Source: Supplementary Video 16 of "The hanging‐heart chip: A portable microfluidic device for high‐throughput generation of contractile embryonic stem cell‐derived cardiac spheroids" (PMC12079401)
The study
The authors culture mouse embryonic stem cells (D3 line) as spheroids in hanging drops on a pipette-operated chip, in differentiation medium meant to yield cardiomyocytes, and test how the spheroids respond to drugs.

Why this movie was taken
It belongs to a set of before/after recordings at 0, 0.01 and 1 µM isoproterenol. By its caption, this is the recording after 1 µM. For this test, spheroids seeded at 3 × 10^4 cells/mL and cultured for 12 days were exposed on the chip for 10 min. Single transmitted-light view, no fluorescent marker; one spheroid in a round chip opening (designed diameter 2 mm). The methods give 25 frames/s for such recordings; no clock or scale bar is visible in the supplied frames. Unsure: the text also cites a Movie 16 for medium changes, so numbering is inconsistent, and the frames carry no label confirming drug or dose.

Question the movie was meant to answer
Does the spheroid show any movement after treatment, and if so where, how often and how regularly?

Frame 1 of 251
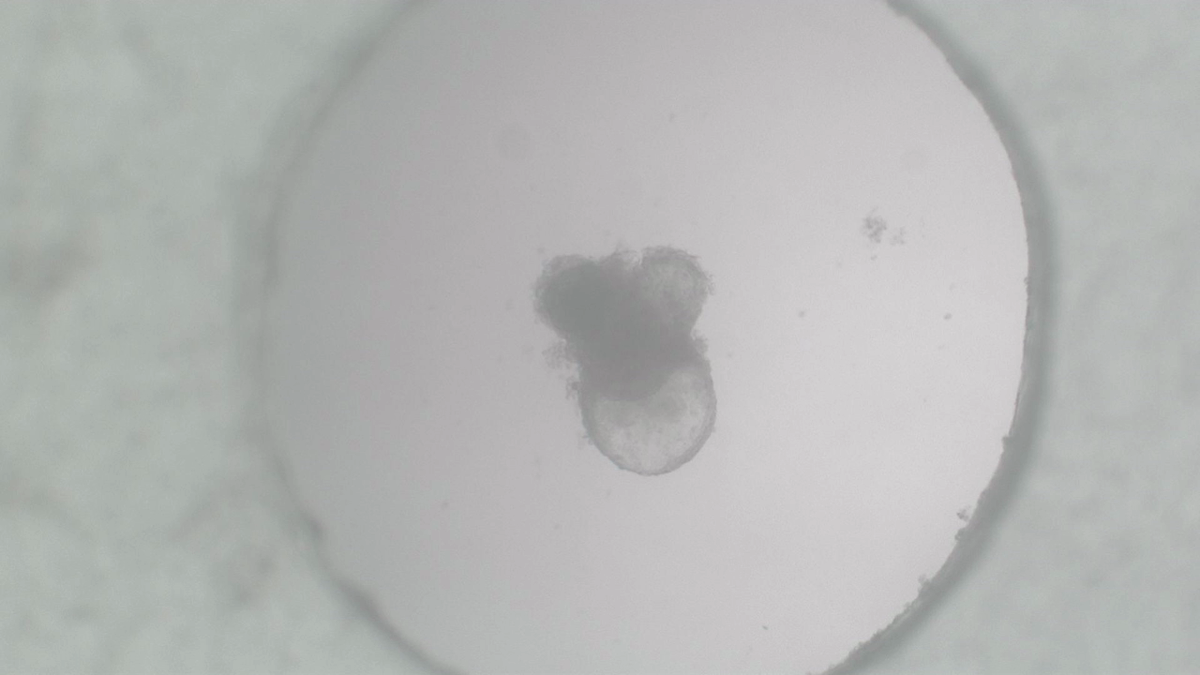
The stem cells have built a lobed embryoid body in which differentiation has probably produced several tissues. A dense, light-blocking mass of packed cells joins a large translucent lobe with a thin, smooth rim and a smaller, paler lobe. The large lobe looks like a fluid-filled cyst; in other embryoid bodies, such cysts are often lined by endoderm-like epithelium. Taking the opening as 2 mm, the whole body is roughly 0.6 mm long. The dense mass has a ragged margin, probably of loosely attached or shed cells.

If cardiomyocytes have formed, pacemaker-like cells should fire spontaneously, gap junctions should spread the depolarization, and calcium entry plus sarcoplasmic reticulum release should drive contraction. A contracting patch could also tug passively on a compliant cyst wall, so the place that moves most need not be the place that contracts. Isoproterenol, reportedly already given at 1 µM, activates β-adrenergic receptors; through cAMP and PKA, it typically speeds pacing, strengthens calcium transients and hastens relaxation in responsive heart cells.

The body is intact, but without a marker its shape cannot identify cardiomyocytes, and one still cannot show beating. The test is whether its tissue deforms repeatedly, rather than drifting as a whole in the drop.

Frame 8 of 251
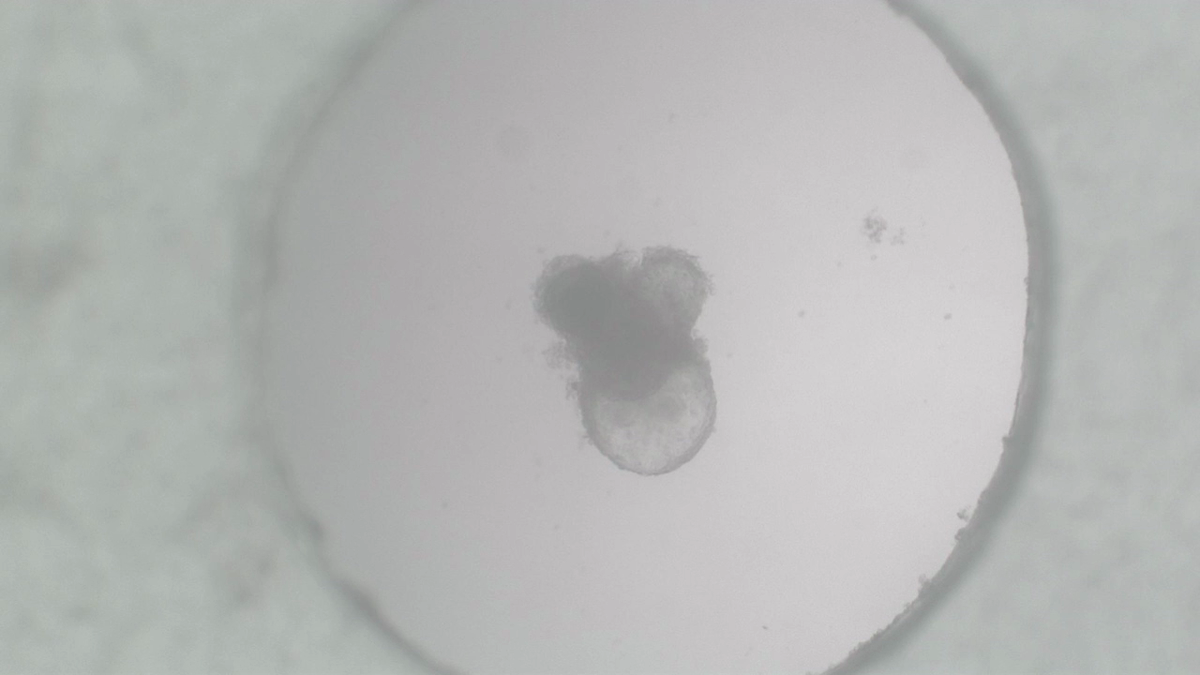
The embryoid body shows no resolvable contraction over this interval. The dense mass, the smooth rim of the large cyst-like lobe and the smaller lobe keep their outlines and their positions relative to one another, and faint tonal differences inside the large lobe are too slight to count as wall movement. The body does not drift or rotate relative to the loose cell debris in the drop either, so this stretch gives a steady baseline for judging later deformation.

At the stated 25 frames/s, the interval lasts only about 0.28 s. In other mouse stem-cell cultures, cardiomyocytes often beat around one to a few times per second, so a beating patch could simply be in diastole here, with calcium returned to the sarcoplasmic reticulum and pacemaker-like cells depolarizing toward threshold. Equally, the body may hold no contractile tissue, or too little to move these walls visibly. The quiet stretch therefore says nothing yet about rate, regularity or a response to isoproterenol.

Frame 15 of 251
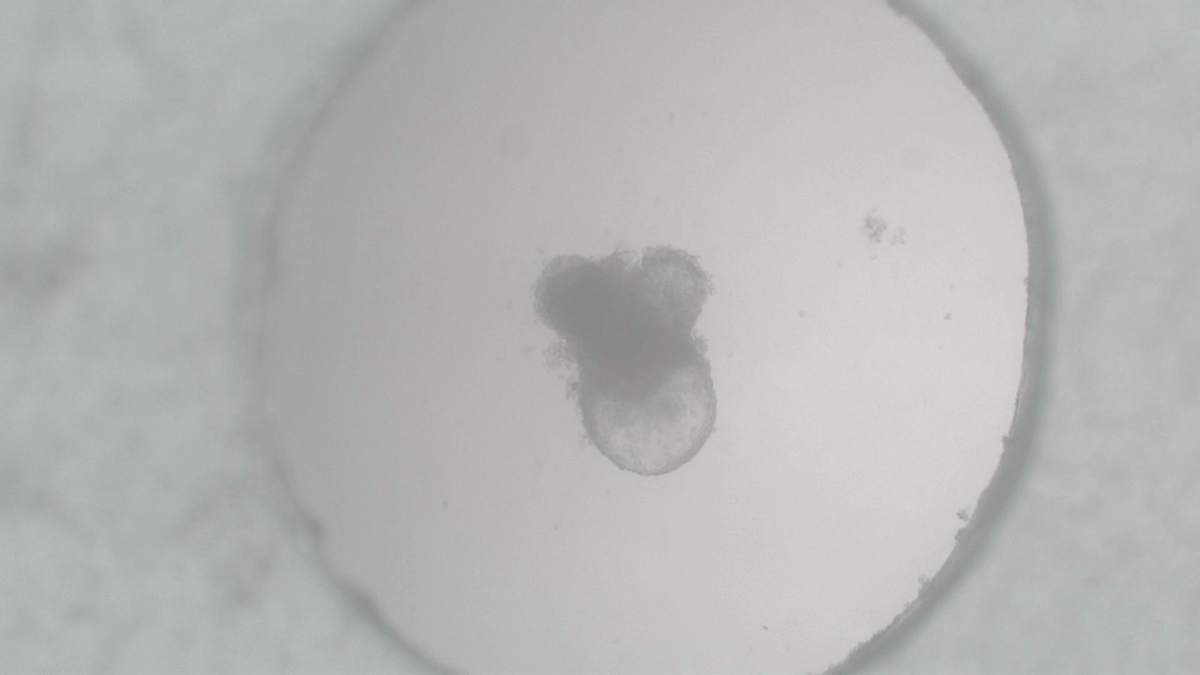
The embryoid body stays mechanically quiet, with no contraction I can resolve. The dense mass, the cyst-like lobe's rim and the smaller lobe keep their shapes and spacing, and the body holds its place relative to the loose debris, so neither a local twitch nor a passive tug on the cyst wall shows.

Together with the earlier stretch, the tissue has now been still for about 0.56 s at the stated 25 frames/s. A twitch in stem-cell-derived heart cells usually lasts a tenth of a second or more, so one large enough to move these walls should span several frames. Regular, visible beating faster than about 1.8 per second is therefore unlikely here, which argues against a fast, strong rhythm under isoproterenol in this stretch. Slower or intermittent pacing, twitches too weak or too deep in the opaque mass to see, or no working cardiomyocytes all remain possible.

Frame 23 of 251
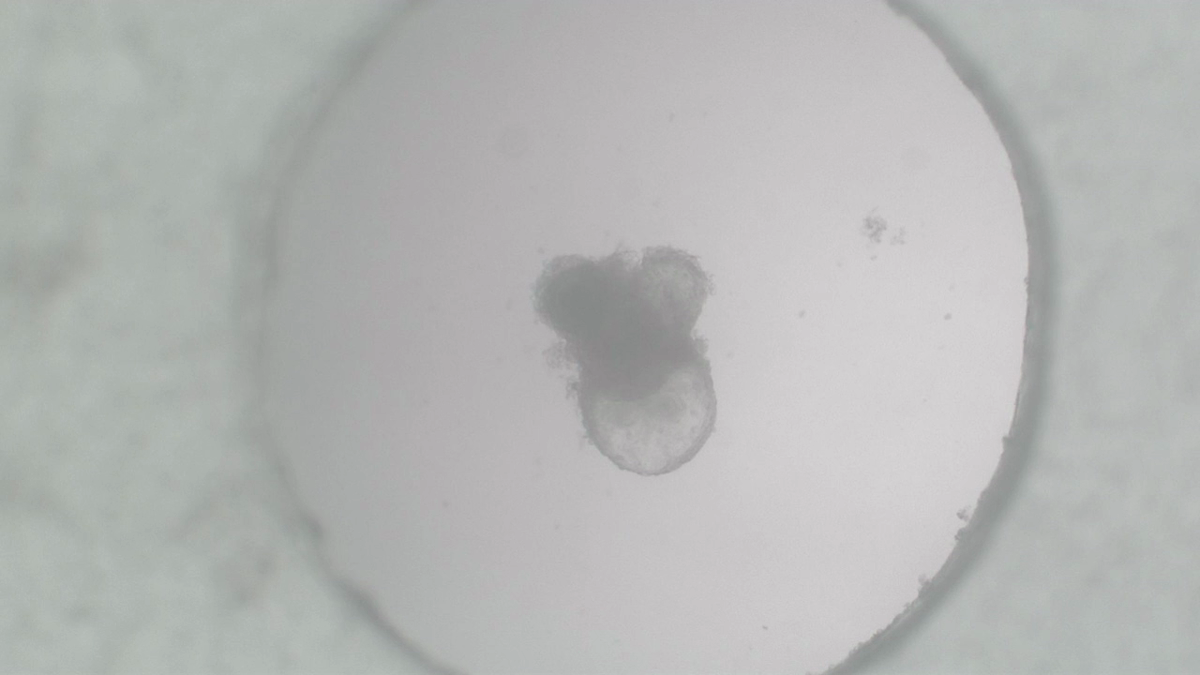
The embryoid body remains mechanically quiet, with no resolvable contraction or recoil. The dense mass keeps its ragged margin, and the cyst-like lobe's thin rim neither dimples nor shifts against the smaller lobe. Slight changes in mottling inside the large lobe are not matched by any displacement of its wall, so I would not read them as a twitch. The loose cell debris also holds its place, so no flow in the drop is disturbing the tissue.

The quiet run is now about 0.88 s at the stated 25 frames/s, which makes regular, visible beating faster than roughly 1.1 per second unlikely. If pacemaker-like cells are present, they may be firing slowly or in bursts with pauses, or the contracting patch may be too small to deform the body. Equally, no functional heart muscle may be present. Stillness alone cannot show whether isoproterenol reached its receptors or changed the rate.

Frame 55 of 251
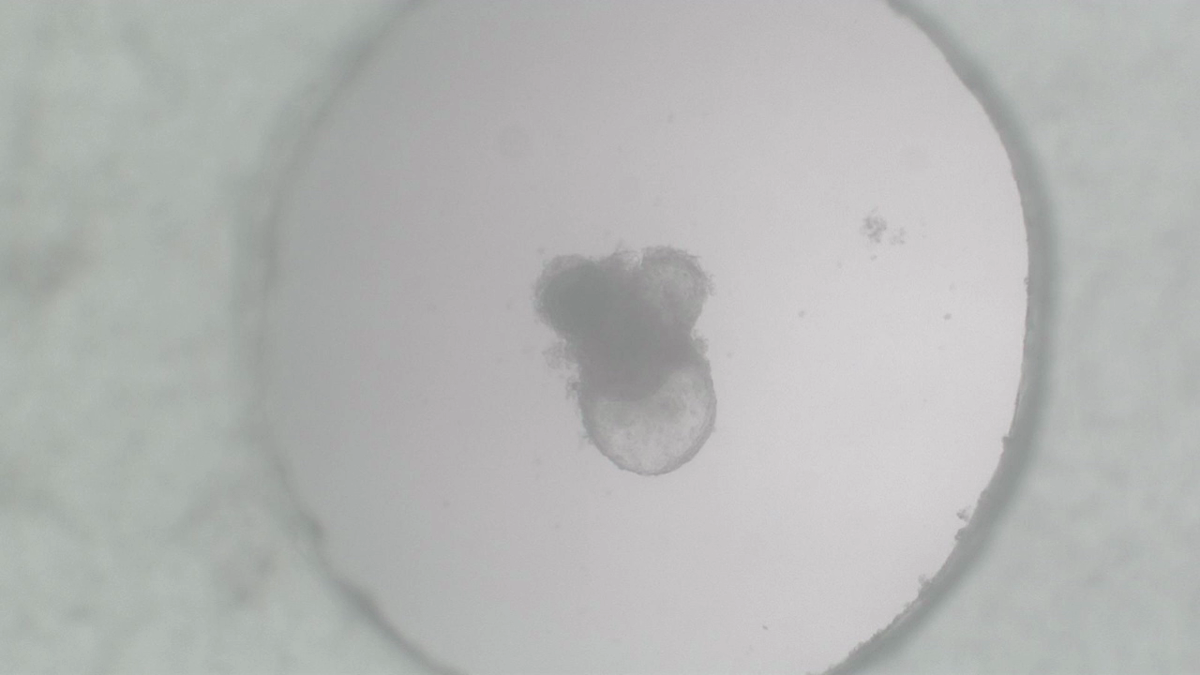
The embryoid body twitches once, so it does contain contractile tissue. About 1.1 s in (at the stated 25 frames/s), the flank of the large cyst-like lobe beside its neck, on the side away from the small lobe, jerks inward by about 2 µm and carries its attached cells with it. The small lobe shifts toward the dense mass by about 1 µm at the same moment. Shortening peaks near 1.2 s and is essentially undone by about 1.4 s. The body as a whole and the loose debris hold still, so the force comes from within the tissue, not from flow or a bump.

A fast pull, slower release and return to the same resting shape are what a cardiomyocyte patch should produce: calcium entry and sarcoplasmic reticulum release drive shortening, then re-uptake lets the wall recoil. Two lobes moving together suggest a patch near their shared neck that drags softer walls along, although without a marker the muscle type is inferred. The tissue then rests to the end of the stretch, about 0.8 s. One beat gives no rate.

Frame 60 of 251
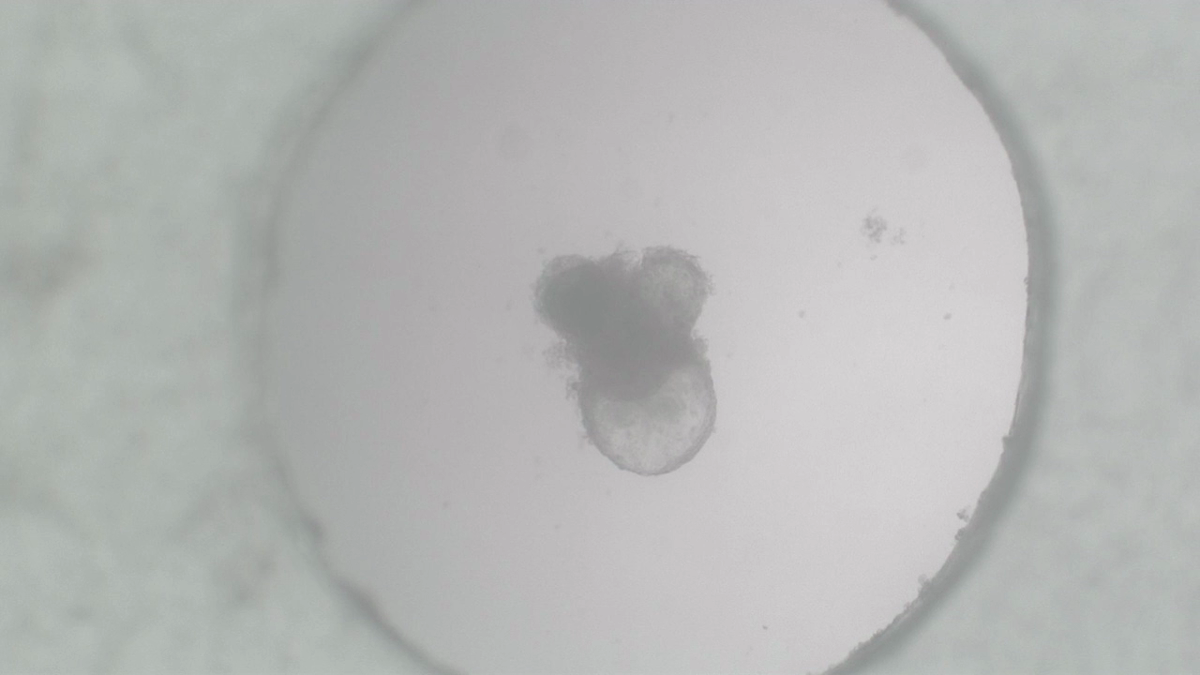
The contractile tissue stays relaxed through 0.2 s of consecutive frames (at the stated 25 frames/s). The flank beside the neck, the small lobe and the cyst rim all hold their resting positions, with no partial pull that would mark a weak second beat. Slight tonal changes inside the lobes are not matched by wall displacement.

About 1.2 s have now passed since the first twitch began, so the next beat, if the tissue is pacing itself, comes at below about 0.8 per second. Between beats, pacemaker-like cells would be depolarizing slowly toward threshold while calcium is held in the sarcoplasmic reticulum; still frames cannot show this. That pause looks long for tissue under β-adrenergic drive, which typically shortens it, but a single twitch could also be an isolated event.

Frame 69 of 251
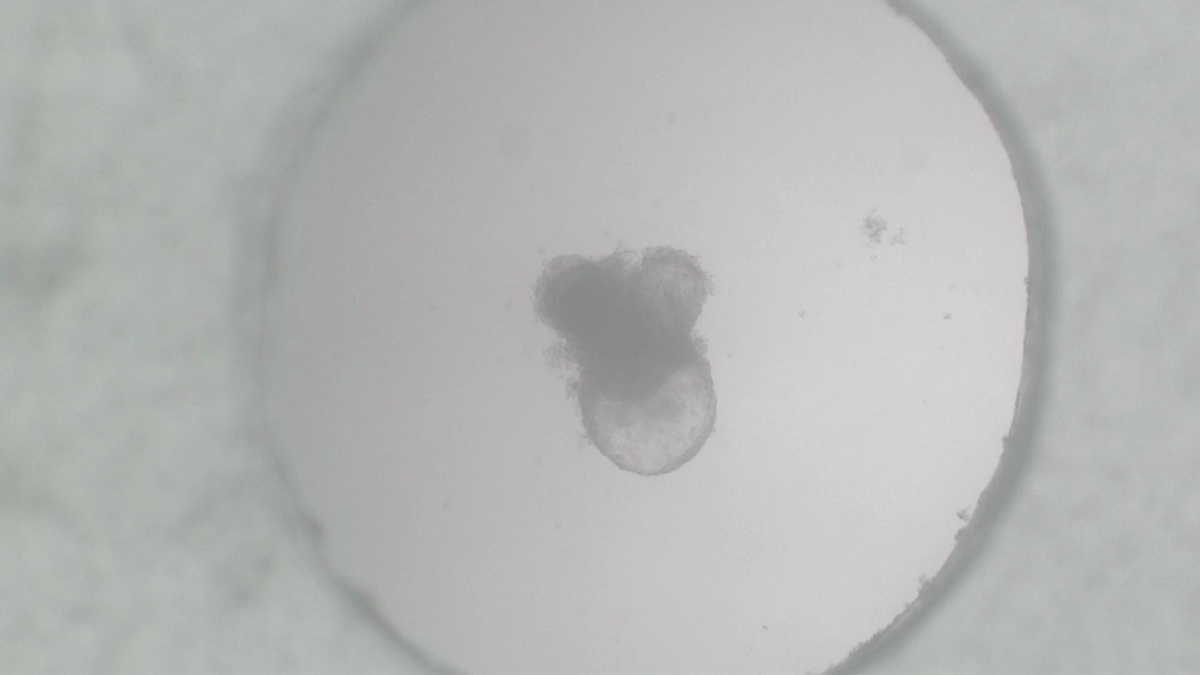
The contractile patch fires again. The flank of the large lobe beside the neck snaps inward by about 2.7 µm, most of it within a single 0.04 s step near 2.6 s, and the small lobe is drawn toward the dense mass by about 1.6 µm. The lower wall of the cyst-like lobe on the same side follows, while its opposite wall hardly moves. By the last frame of the stretch, about 0.16 s after the steep rise, most of the displacement has been undone.

The same places move in the same directions as in the first twitch, which points to one fixed patch excited as a unit, probably through gap junctions, rather than scattered cells firing separately. The two beats are about 1.4 s apart, an instantaneous rate of 0.7 per second. This pull is slightly larger than the first. One interval cannot show regularity, and this movie alone cannot tell an isoproterenol effect from the tissue's own pacing.

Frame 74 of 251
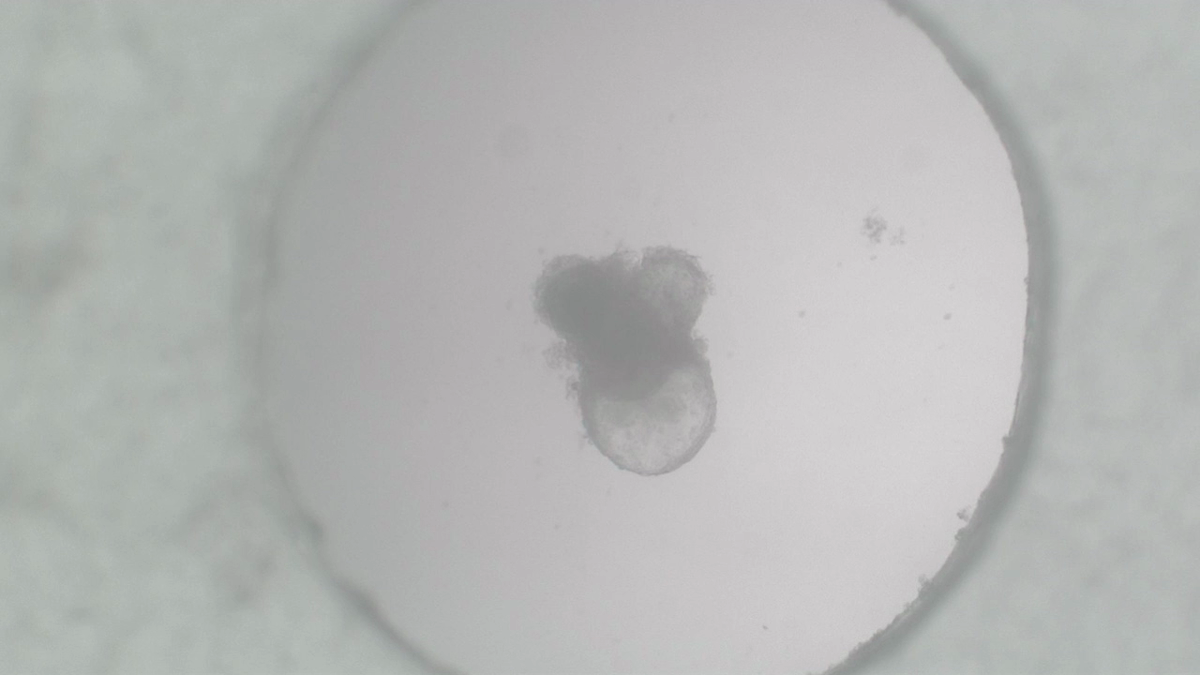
The heart-like patch finishes relaxing from its second beat and comes to rest. A last trace of inward displacement at the flank beside the neck fades over the first frames of this 0.2 s stretch (at the stated 25 frames/s), and the small lobe and cyst rim settle back to the positions they held before the beat.

Shortening was fast and recoil slower, as expected when calcium release is abrupt and its removal by the sarcoplasmic reticulum pump and sodium-calcium exchanger takes longer. Full return to the resting outline argues against a sustained contracture. The whole mechanical event lasted roughly 0.25 to 0.3 s. β-adrenergic signalling typically speeds relaxation by releasing the calcium pump from phospholamban, but without the same tissue's drug-free twitch, this duration cannot be read as a drug effect.

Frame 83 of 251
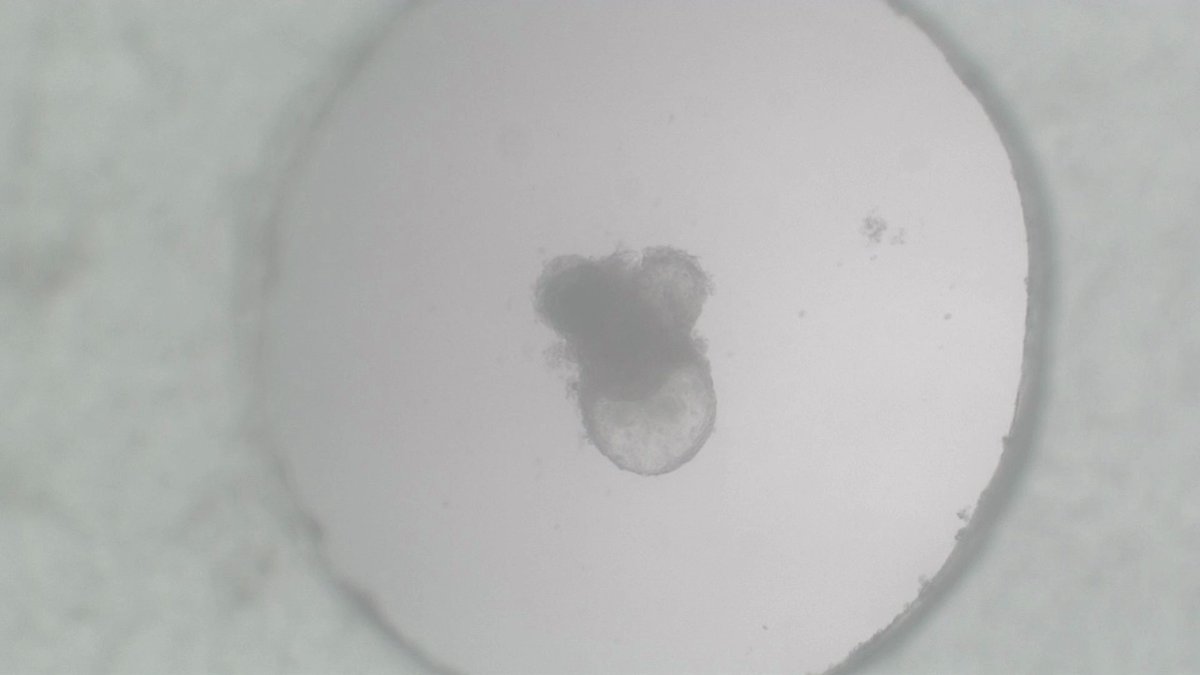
The contractile tissue rests. For another 0.36 s (at the stated 25 frames/s), the neck flank, the small lobe and the cyst rim stay in their relaxed positions, and the loose debris holds its place. The faint change in mottling inside the cyst-like lobe comes without any wall displacement.

About 0.75 s have passed since the second beat began. This is the mechanical diastole in which pacemaker-like cells should be drifting back toward threshold. Tissue beating at the one to several per second often seen in mouse stem-cell cultures would have fired again or be about to; here the earlier 1.4 s interval still predicts a later beat. Nothing so far separates isoproterenol-modified pacing from the tissue's own slow rhythm.

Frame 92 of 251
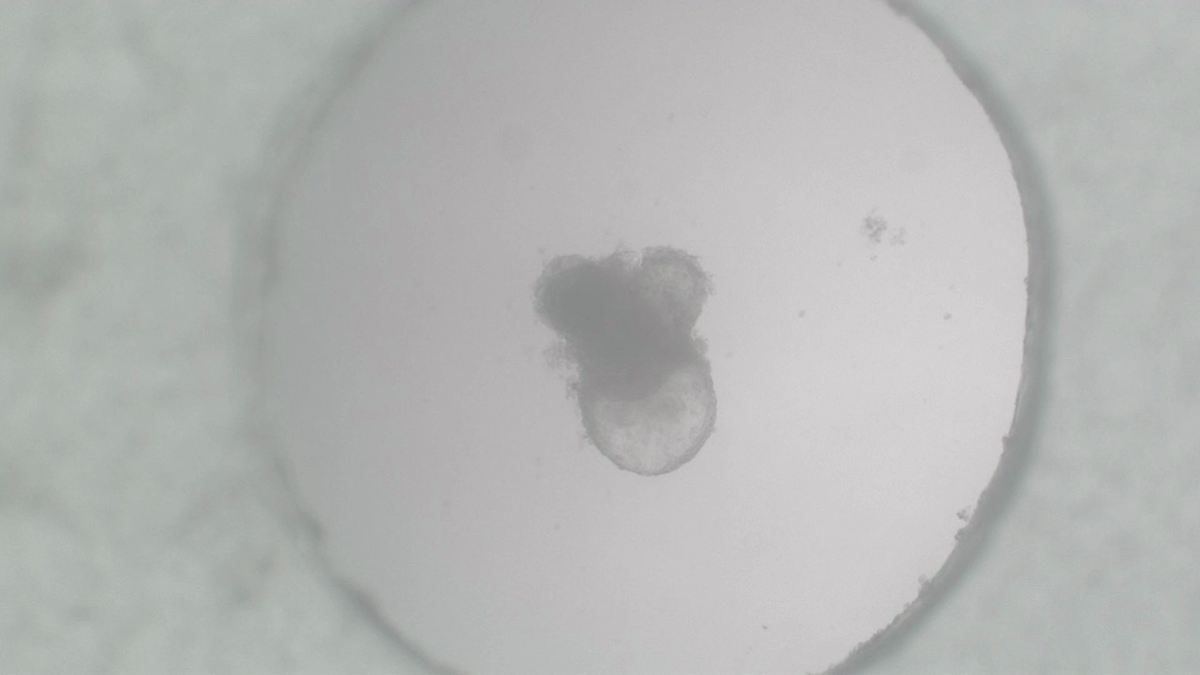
The contractile tissue remains relaxed for another 0.36 s at the stated 25 frames/s. The neck flank, small lobe and cyst rim keep their resting outlines and spacing, with no partial or failed contraction.

About 1.1 s have passed since the second beat began, still within the 1.4 s that separated the first two, so this pause fits ordinary diastole. It does place the pacing at the slow end for mouse stem-cell heart tissue. A slow drug response is probably not the reason: in heart cells, β-adrenergic cAMP signalling usually acts within seconds to a few minutes, well inside the reported 10 min exposure, although diffusion into the dense mass could take longer.

